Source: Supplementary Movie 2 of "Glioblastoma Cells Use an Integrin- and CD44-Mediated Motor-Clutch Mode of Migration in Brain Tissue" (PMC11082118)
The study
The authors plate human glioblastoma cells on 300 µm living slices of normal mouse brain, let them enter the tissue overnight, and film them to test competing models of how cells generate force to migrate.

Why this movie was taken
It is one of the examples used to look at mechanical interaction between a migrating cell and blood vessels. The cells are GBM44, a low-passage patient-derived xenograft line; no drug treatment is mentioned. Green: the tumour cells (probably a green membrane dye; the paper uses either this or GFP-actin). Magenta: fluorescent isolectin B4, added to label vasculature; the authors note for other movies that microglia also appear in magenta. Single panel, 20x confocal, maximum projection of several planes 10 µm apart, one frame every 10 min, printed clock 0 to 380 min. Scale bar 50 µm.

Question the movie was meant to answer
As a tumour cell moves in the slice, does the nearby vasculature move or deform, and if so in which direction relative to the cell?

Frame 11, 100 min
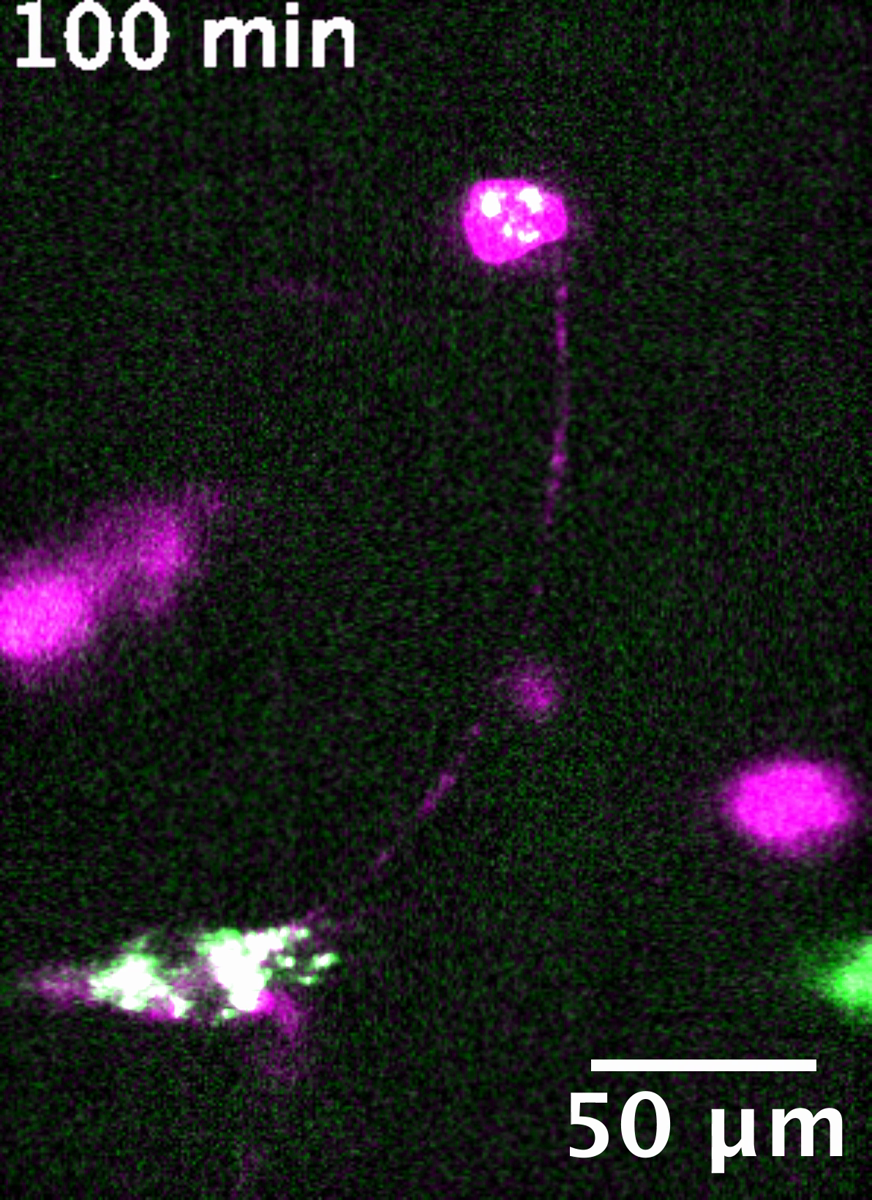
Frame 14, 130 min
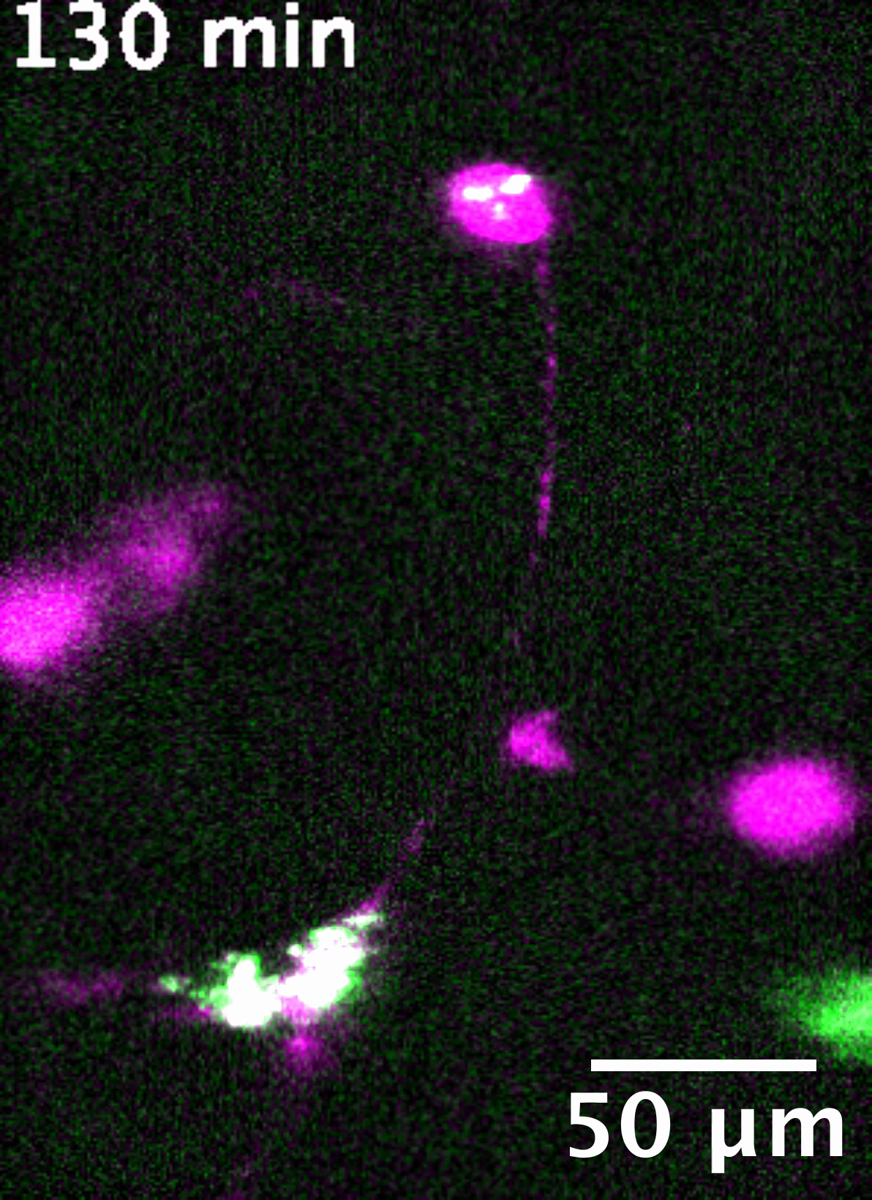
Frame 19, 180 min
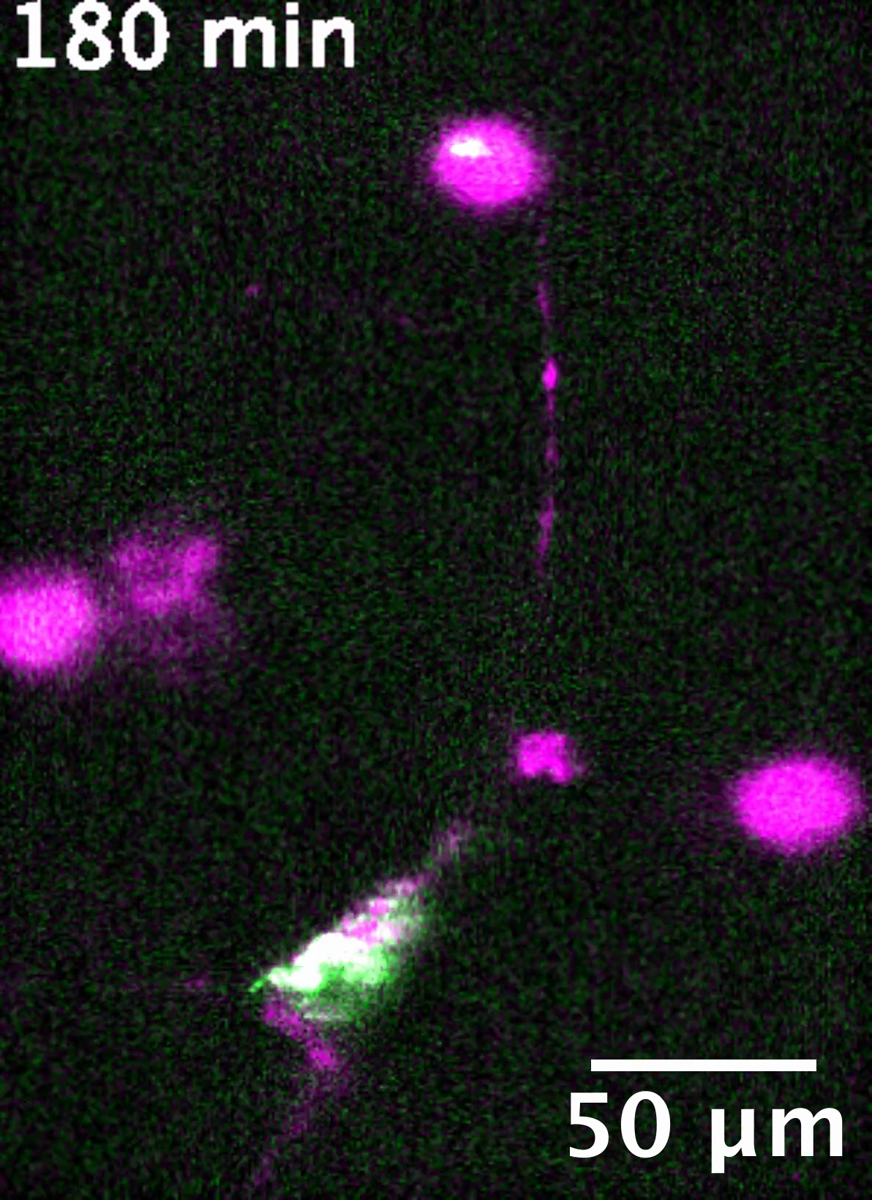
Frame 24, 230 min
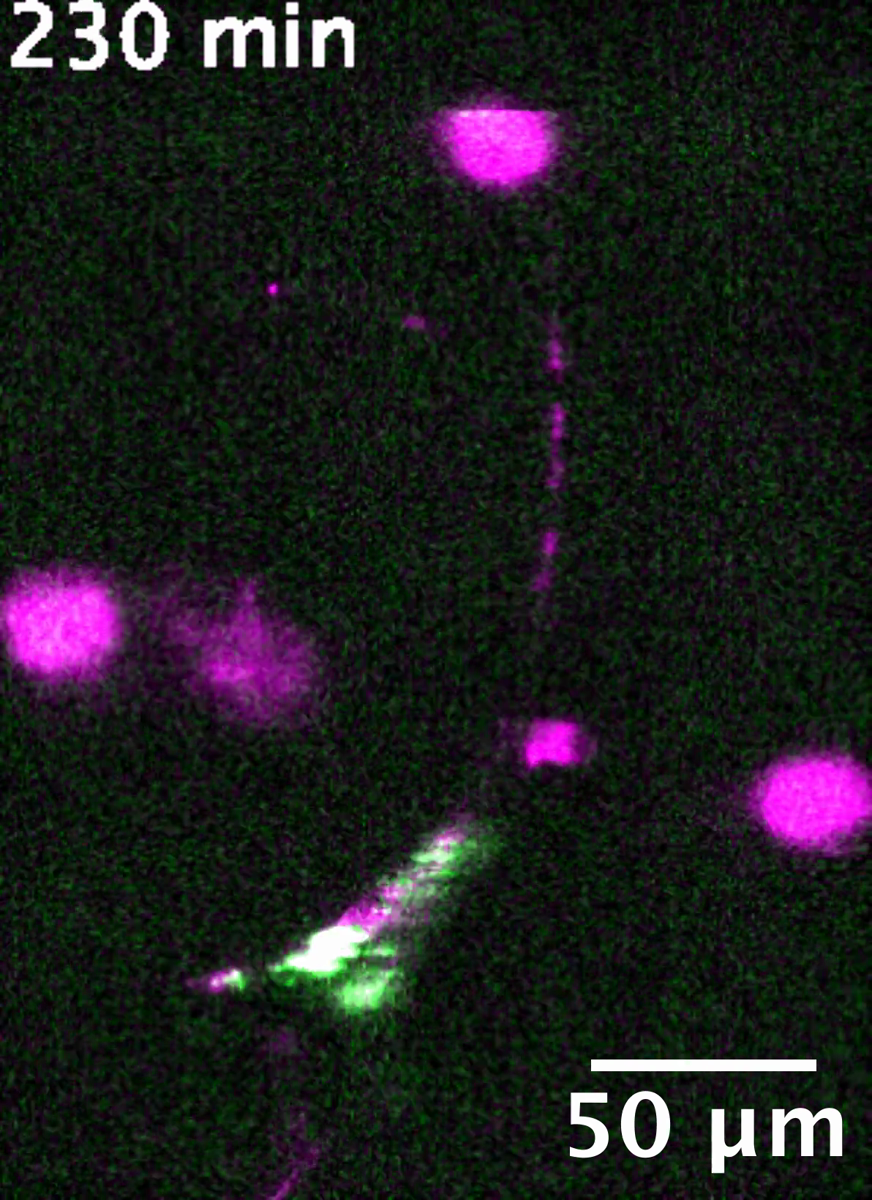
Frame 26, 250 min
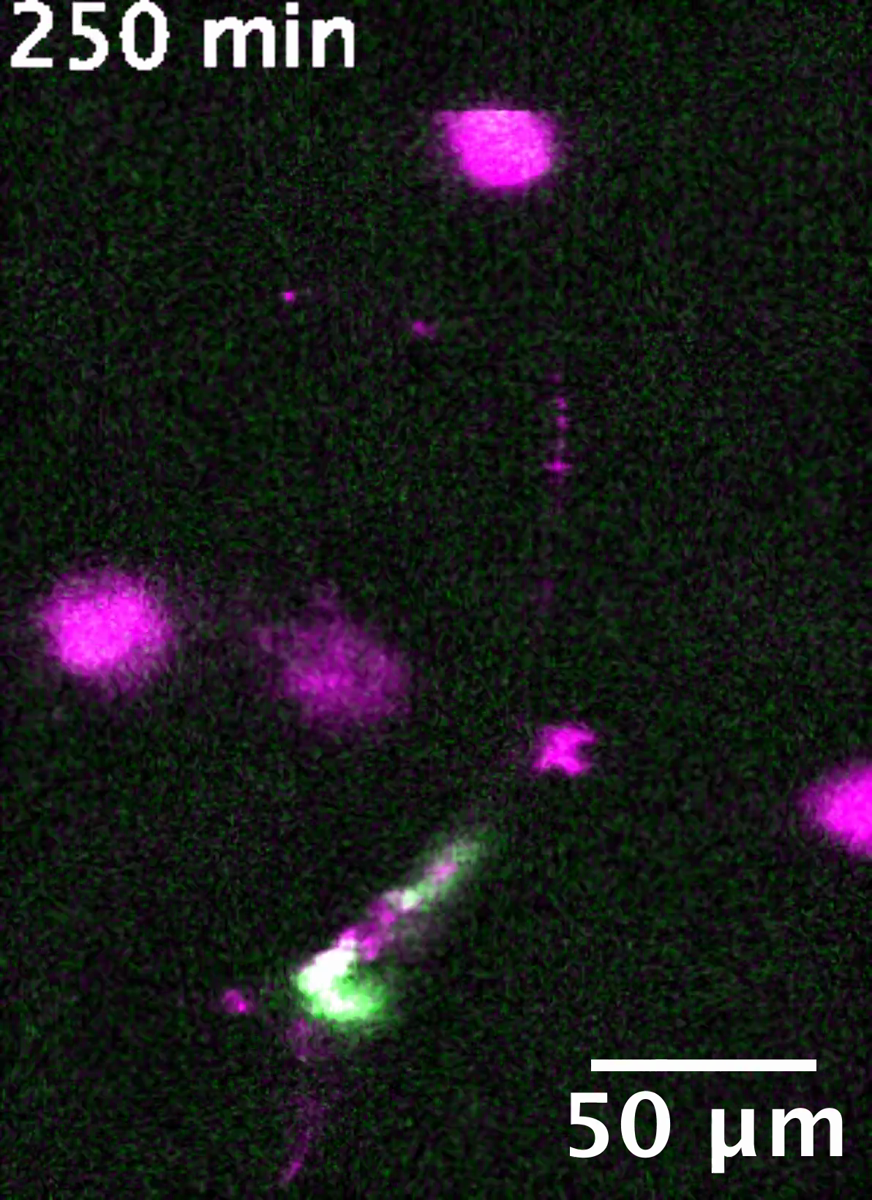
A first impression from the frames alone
The visible end of the capillary travels tens of µm toward the tumour cell and later returns most of the way. A line continues above the uppermost body early on but is no longer seen from about 100 min. The top of the visible strand then recedes toward the tumour cell until about 270 min, by very roughly 40 µm. It moves back up by roughly 35 µm by 350 min, even as the tumour cell approaches. Inference: a free or weakly held end may be reeled in and then slowly recoil, a largely reversible viscoelastic stretch lasting over an hour. Part of the return could instead come from the advancing cell pushing or spreading the strand. The notes reported only the early recoil of at least 10 µm.

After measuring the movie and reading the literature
Dragged vessel strand slides partly back
In one movie of one glioblastoma cell, a thin vessel-like strand is dragged about 60 µm toward the cell and then slides back by only about a third of that distance as the cell moves up it; why it slides back is untested.

Why the strand slides back could not be tested, and the return has been seen in one strand beside one cell, in 1 of 4 movies viewed. What can be said is that a thin isolectin-positive strand is dragged toward a glioblastoma cell and later recovers part of the way.

The pull is solid. A bead first seen below the uppermost round body moves about 60 µm toward the cell between 40 and 270 min. All 12 steps of the first two hours of that pull beat a shuffled control; later steps are more mixed. Its fastest half hour, about 12 nm/s, exceeds the 0-7 nm/s the paper plots for other segments.

The return is smaller than the first reader thought and rests on thinner evidence. Both beads that could be followed reverse: one regains about 20 µm, the other at least 13 µm before the cell covers it. Only the 280-290 min step clearly beats the control; the step before it is borderline, a direct 270-290 comparison fails, and some longer matches disagree. Local reference objects move less than 2 µm along the strand, so drift is not the cause. The visible end suggested near-complete return because faint pieces reappear.

Release of tension remains the likeliest reading, at about even odds. Shortly before the reversal the cell leaves a strand piece behind. But a search for dim green signal weakened this: in the clearest reverse step a thin process may already reach the bead, so carrying or pushing by the cell front is a serious rival. Rearward movement of the left-behind pieces does not help, because a neighbouring body shifts as much. A slingshot, with recoil throwing the cell forward, fits poorly: the biggest body step comes when the strand is almost still. A free upper end and the strand's identity as a capillary are also unproven.

The paper uses this movie for pulling only, with a kymograph of an early segment beside the cell. Its text expects relaxation at a releasing rear and says full snap-back was not always seen. Liu 2019 already reported relaxation behind cells and occasional pushing. What is left is one measured example, ahead of a patient-derived cell, of roughly one-third recovery, and a caution that one cell can show vessel material moving toward it early and away from it later.

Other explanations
1. A thin leading process pushes or carries the strand forward: about 35%. For: dim green nears the bead during the clearest reverse step, and cell and strand move the same way. Against: B-C spacing widens from 37-50 px (f27-28) to about 70 px (f30), not expected from compression (bead C identity uncertain); the strand stays straight.
2. Pull from above by another cell or the upper body: about 8%. The body moves up (y 143 to 127, f28-30), but also did so from f12 while the strand still moved down; its position is distorted by the seam.
3. Focus change or dimming only: about 5% for the whole effect. Against: low zero-shift correlations. It probably explains part of the visible-end motion.
4. Drift or stitching: about 2%. Against: references move 7 px or less in y.

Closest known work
Nearest: PMC6818150 (Liu 2019, opened in passages). Same slice system, U251 cells: 6 of 8 pull vessels at the leading edge (4.2 nm/s) with vessel relaxation at the trailing edge (3.8 nm/s), shown as elastic recovery after de-adhesion; 2 of 8 push. Left as new here: in one patient-derived cell, return is seen ahead of the cell and compared with the total pull (about a third).
PMC6414652 (Wang 2019, opened in passages): slingshot migration in synthetic fibres, rear adhesion failure with sudden recoil and forward translocation. Similar order of events, but synthetic matrix and sudden recoil.
PMC11082118 (source, opened in passages): pulling only. Searches found no closer paper; that is not proof of absence.

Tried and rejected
Fixed-column kymograph lost f18 where the strand shifts sideways; replaced by a ridge-following profile. Half-window and several long-interval correlations gave 50-90 px jumps, discarded as matches to neighbouring beads, which is a judgement. Slingshot: rejected as leading reading because body steps do not track strand steps. Rear pieces as evidence of release: dropped because a nearby body shifts equally. Argument that the strand moves well ahead of the cell tip: weakened by the dim-green test. Intensity totals cannot separate dimming from movement. The small-body track fails after about f29 when it merges with the cell. Template match of the lower pieces across f26-27 is unreliable. No z-planes available.

